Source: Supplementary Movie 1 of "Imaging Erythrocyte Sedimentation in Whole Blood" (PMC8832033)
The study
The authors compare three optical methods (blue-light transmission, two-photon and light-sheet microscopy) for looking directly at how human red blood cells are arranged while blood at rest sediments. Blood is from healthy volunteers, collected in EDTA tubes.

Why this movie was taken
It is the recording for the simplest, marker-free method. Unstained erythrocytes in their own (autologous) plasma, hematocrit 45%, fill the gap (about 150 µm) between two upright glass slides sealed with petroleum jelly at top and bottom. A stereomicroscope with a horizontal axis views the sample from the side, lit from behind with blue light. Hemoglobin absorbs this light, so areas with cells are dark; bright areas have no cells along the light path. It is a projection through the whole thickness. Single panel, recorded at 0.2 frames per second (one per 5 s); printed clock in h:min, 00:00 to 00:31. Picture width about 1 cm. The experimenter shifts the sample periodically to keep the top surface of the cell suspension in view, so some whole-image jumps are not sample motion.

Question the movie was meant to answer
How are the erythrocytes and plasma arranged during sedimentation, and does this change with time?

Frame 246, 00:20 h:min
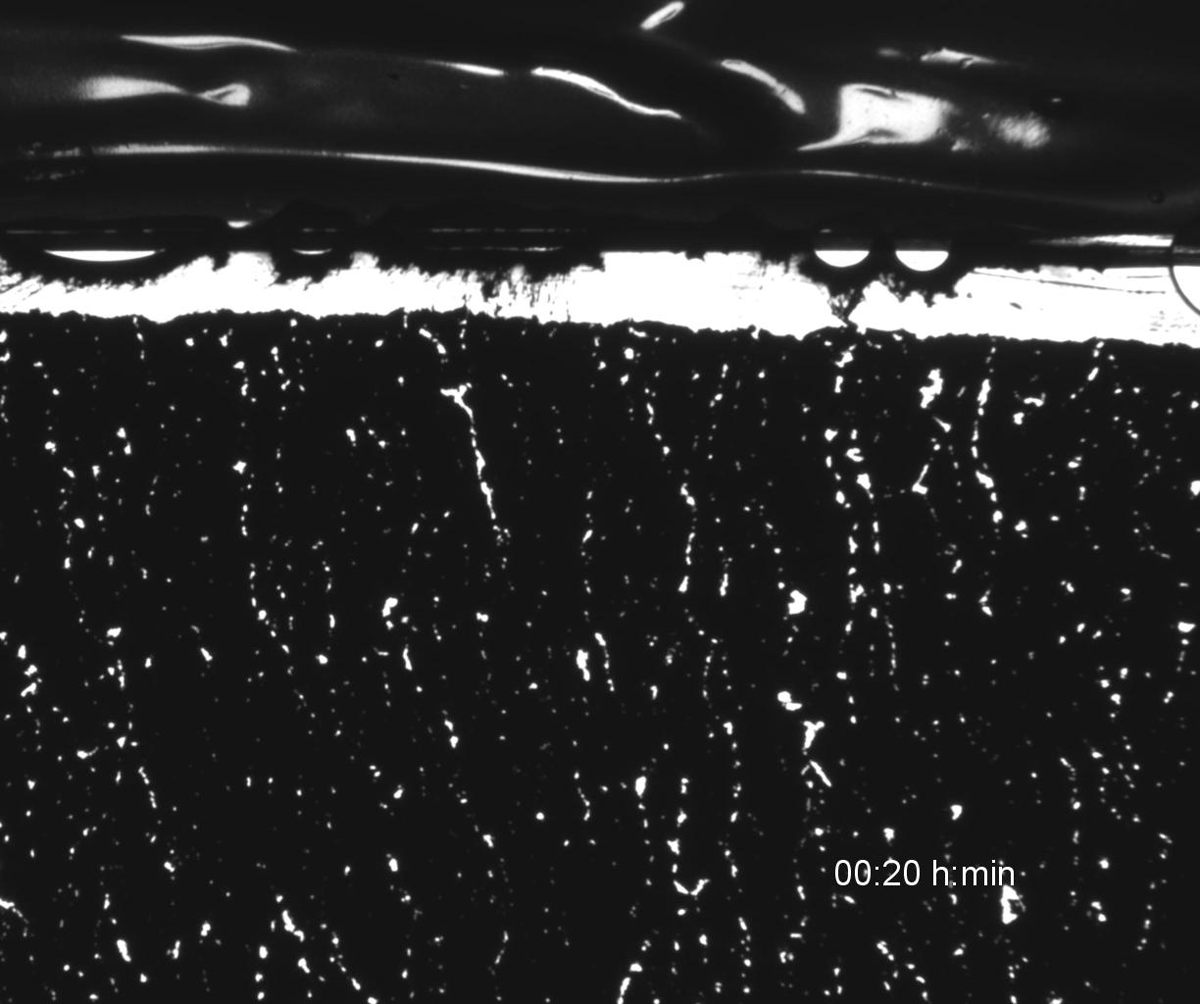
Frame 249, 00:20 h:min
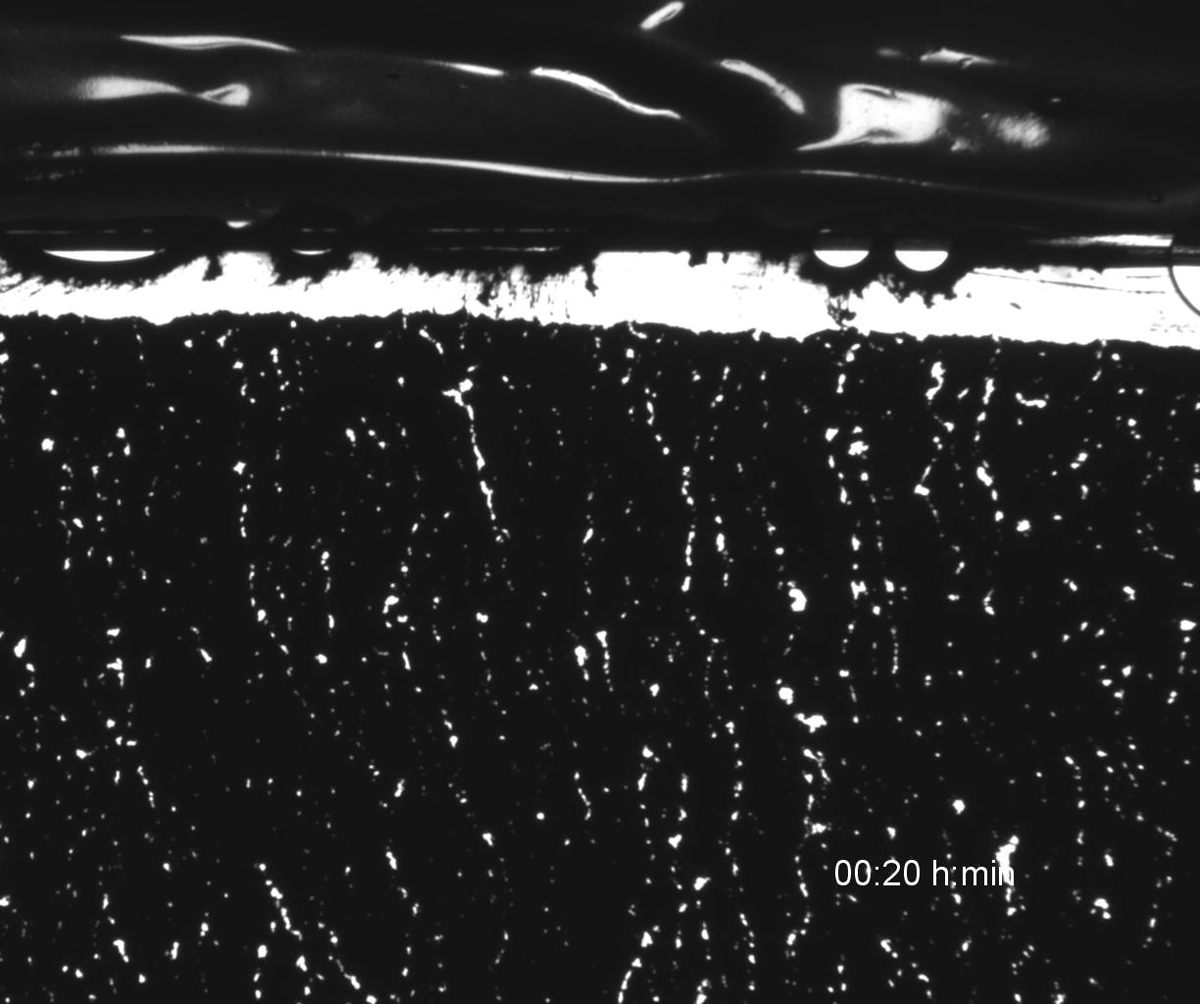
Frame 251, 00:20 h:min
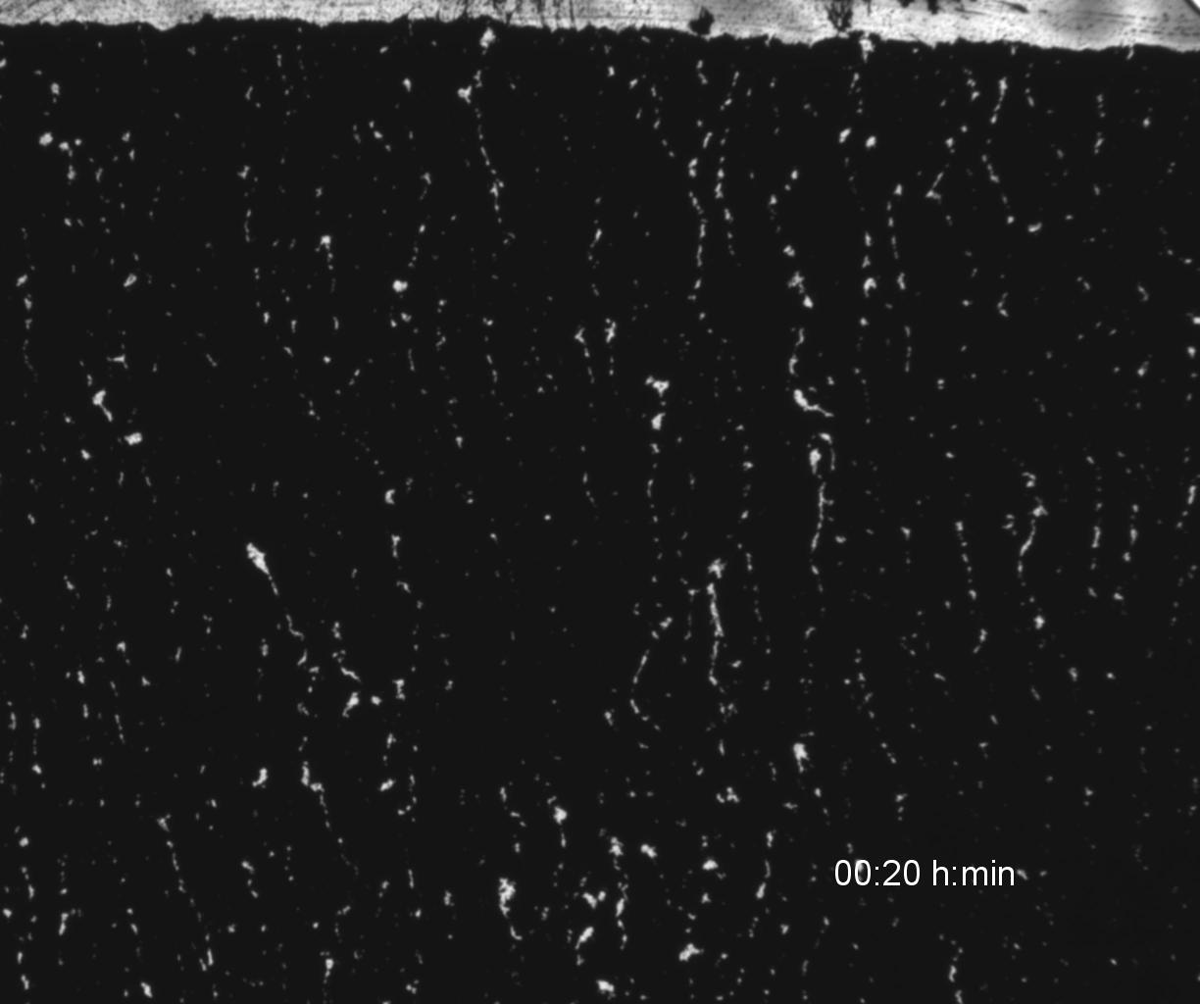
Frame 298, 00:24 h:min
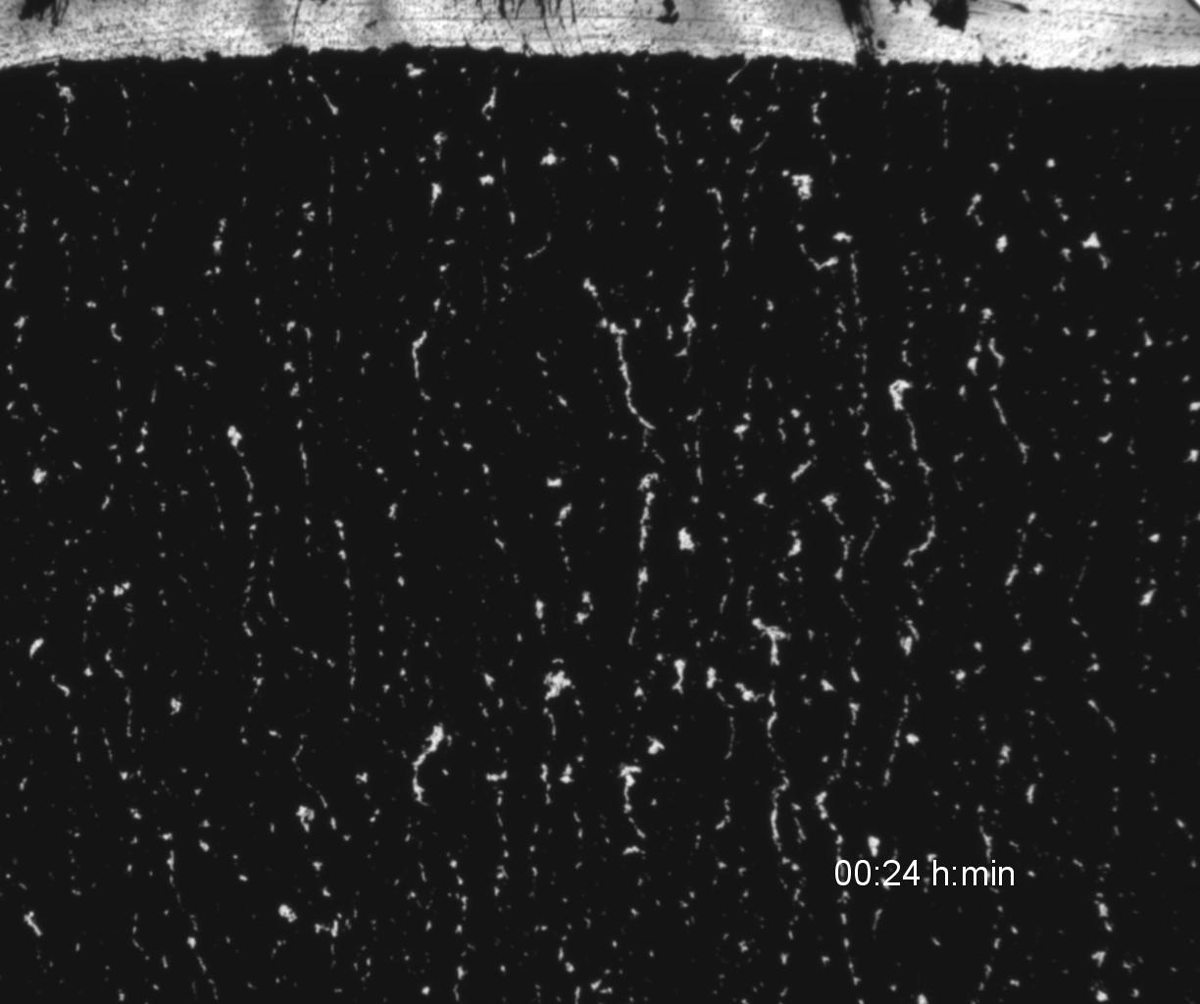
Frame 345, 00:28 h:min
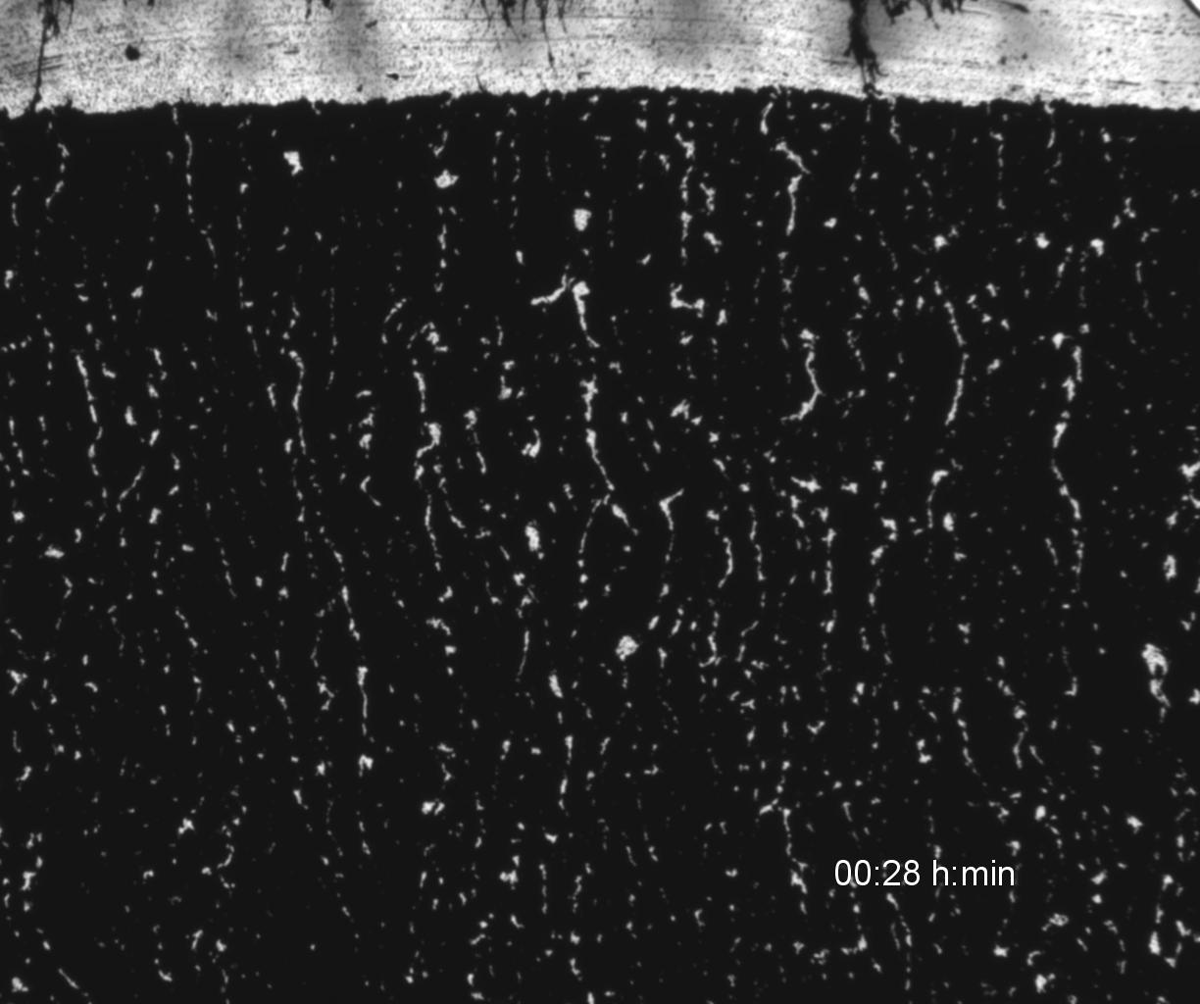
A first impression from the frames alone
Sideways spreading may account for much of the apparent collapse. Right-hand tracks move away from the middle at up to about 2 µm/s while left-hand ones barely shift and the glass is still. Across a view about 1 cm wide this is a stretch rate of order 0.0002 per second, similar to the vertical shortening rate (about 1 µm/s over 6 mm). The two nearly cancel, so the visible network could be flowing down and out at almost constant area, with little net loss of plasma. Surface fall in such a narrow view would then overstate local compaction. Plasma layer growth and the increase in open tracks show that some separation does occur.

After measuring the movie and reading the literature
Settling blood sheet also spreads sideways
In one film of a thin upright sheet of settling blood, the red-cell network in view spreads sideways about as fast as it shortens vertically, so it shows little net loss of area while its surface falls; the cause lies outside the view and is untested.

What could not be tested comes first. The spacer edges are never in view, there is one movie of one slide chamber, and nothing varies lamp, tilt or gap. The cause of the sideways motion is therefore inference.

The motion itself is real. The reader saw the right half of the red-cell network drift outward. Splitting frames 255-375 into 36 space-time tiles, the network stretches sideways in 33 and shortens vertically in 30; the two add to a significant area loss in 1, a gain in 8 and neither in 27. Whole-field fits give a stretch of 2.8e-4 per second falling to 1.2e-4, and a net area rate of +1.6e-4 falling to about zero. Independent tracking gives area changes within 2% per 140 s, +3% over 420 s, and recovers a known warp. Glass marks do not move. Meanwhile the surface falls at 1.0-1.5 µm/s.

The stretch begins earlier and stronger: 39 of 39 tiles at frames 100-240, with network rising at 2-3 µm/s low in the field at 100-160 and parting to both sides.

Some measurements go against a simple constant-area picture. Windows at frames 140-220 lose about 4% area in total. At 255-275 dots just under the surface lag it in 4 of 4 columns, allowing a thin compacting layer. Interface bumps show a weaker, noisy stretch. Large plasma blobs rise through the network, so bright spots are imperfect markers of cells.

The chamber is not open sideways: Parafilm closes its sides, about 1.3 cm apart in Fig. 1C. Network moving outward should therefore turn near the spacers, and slow circulation of the sheet is the best account, at about 50%. A slow gap change or leak is the main rival. Turning is not seen; lateral speed still rises at the edge of the view.

So the reader is partly right. In this movie and these frames, surface fall does not measure compaction of the network beneath. The wider claim, that spreading explains much of the collapse, is not supported: in a sealed chamber spreading only relocates cells. Movie 3, a 3 mm cuvette, has no comparable stretch in 9 of 9 usable windows, and an added one is recovered in 9 of 9; its early windows were unusable. Surface speeds cannot decide it, because healthy samples differ widely.

The paper mentions wall effects but no lateral flow. Searches found no measurement in blood. It is a caution about one film, not a general property of sedimenting blood. Filming the full width, with the lamp continuous or pulsed, would settle it.

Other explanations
1) Gap change, seal leak or relaxation after loading squeezing blood sideways (about 25%): for, decay of the stretch from 7.8 to 1.2e-4 and net area gain at 255-295; against, early dudx is nearly cancelled by dvdy, whereas pure squeezing would give a net gain as large as the stretch.
2) Uneven gap thickness (102-170 µm between containers): may give net area terms of about 0.6e-4 (my estimate), not the stretch; contributory.
3) Tilt-driven, lamp-heated or loading-induced density circulation: possible drivers of the favoured reading; the surface is tilted at first (y 23 left, 45 right); none testable here.
4) Holes moving relative to cells (about 15-20%): blobs do, and interface bumps (the only cell-phase marker) give a weaker, noisy slope; but small dots just below the surface mostly move with it.
5) Stage, zoom or tracking artefact (<3%): fixed marks stay put, the gradients have opposite sign, synthetic controls pass.
6) Spreading in place of separation across the chamber (<10%).

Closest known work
Nearest opened: PMC8832033 (source paper): same movie, network, cracks and general wall effects; left as new is only the measured in-plane flow field and near-zero area change in this one movie. PMC8067274 (opened, passages): blood as percolating gel with delayed collapse and cracks; no displacement field in the passages returned. PMC4457804 (opened, passages): upward plasma return flow from volume conservation in a small chamber; no in-plane circulation in the passages returned. Convection and tilt-driven flow in settling suspensions are recalled general knowledge, not tested; the searches returned no measurement in blood gels, but the index covers only titles and abstracts of open papers.

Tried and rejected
Block velocimetry has the right signs but mixes in rising blobs; slow-dot tracking used instead. Movie 3: first fit empty, second in whole pixels, redone with an added-stretch control. Movie 2 surface threshold unreliable early, redone by edge gradient (frame 10 misdetected). Glass-strip cross-correlation had outliers of up to 87 px where debris passes; kymograph used. The comparison of surface speed with Movie 2 (4.1 mm at frame 31 against 1.4 mm) was dropped as evidence: the healthy range in Supplementary Fig. 2C is wide enough to cover both, and thickness, height and sample differ.

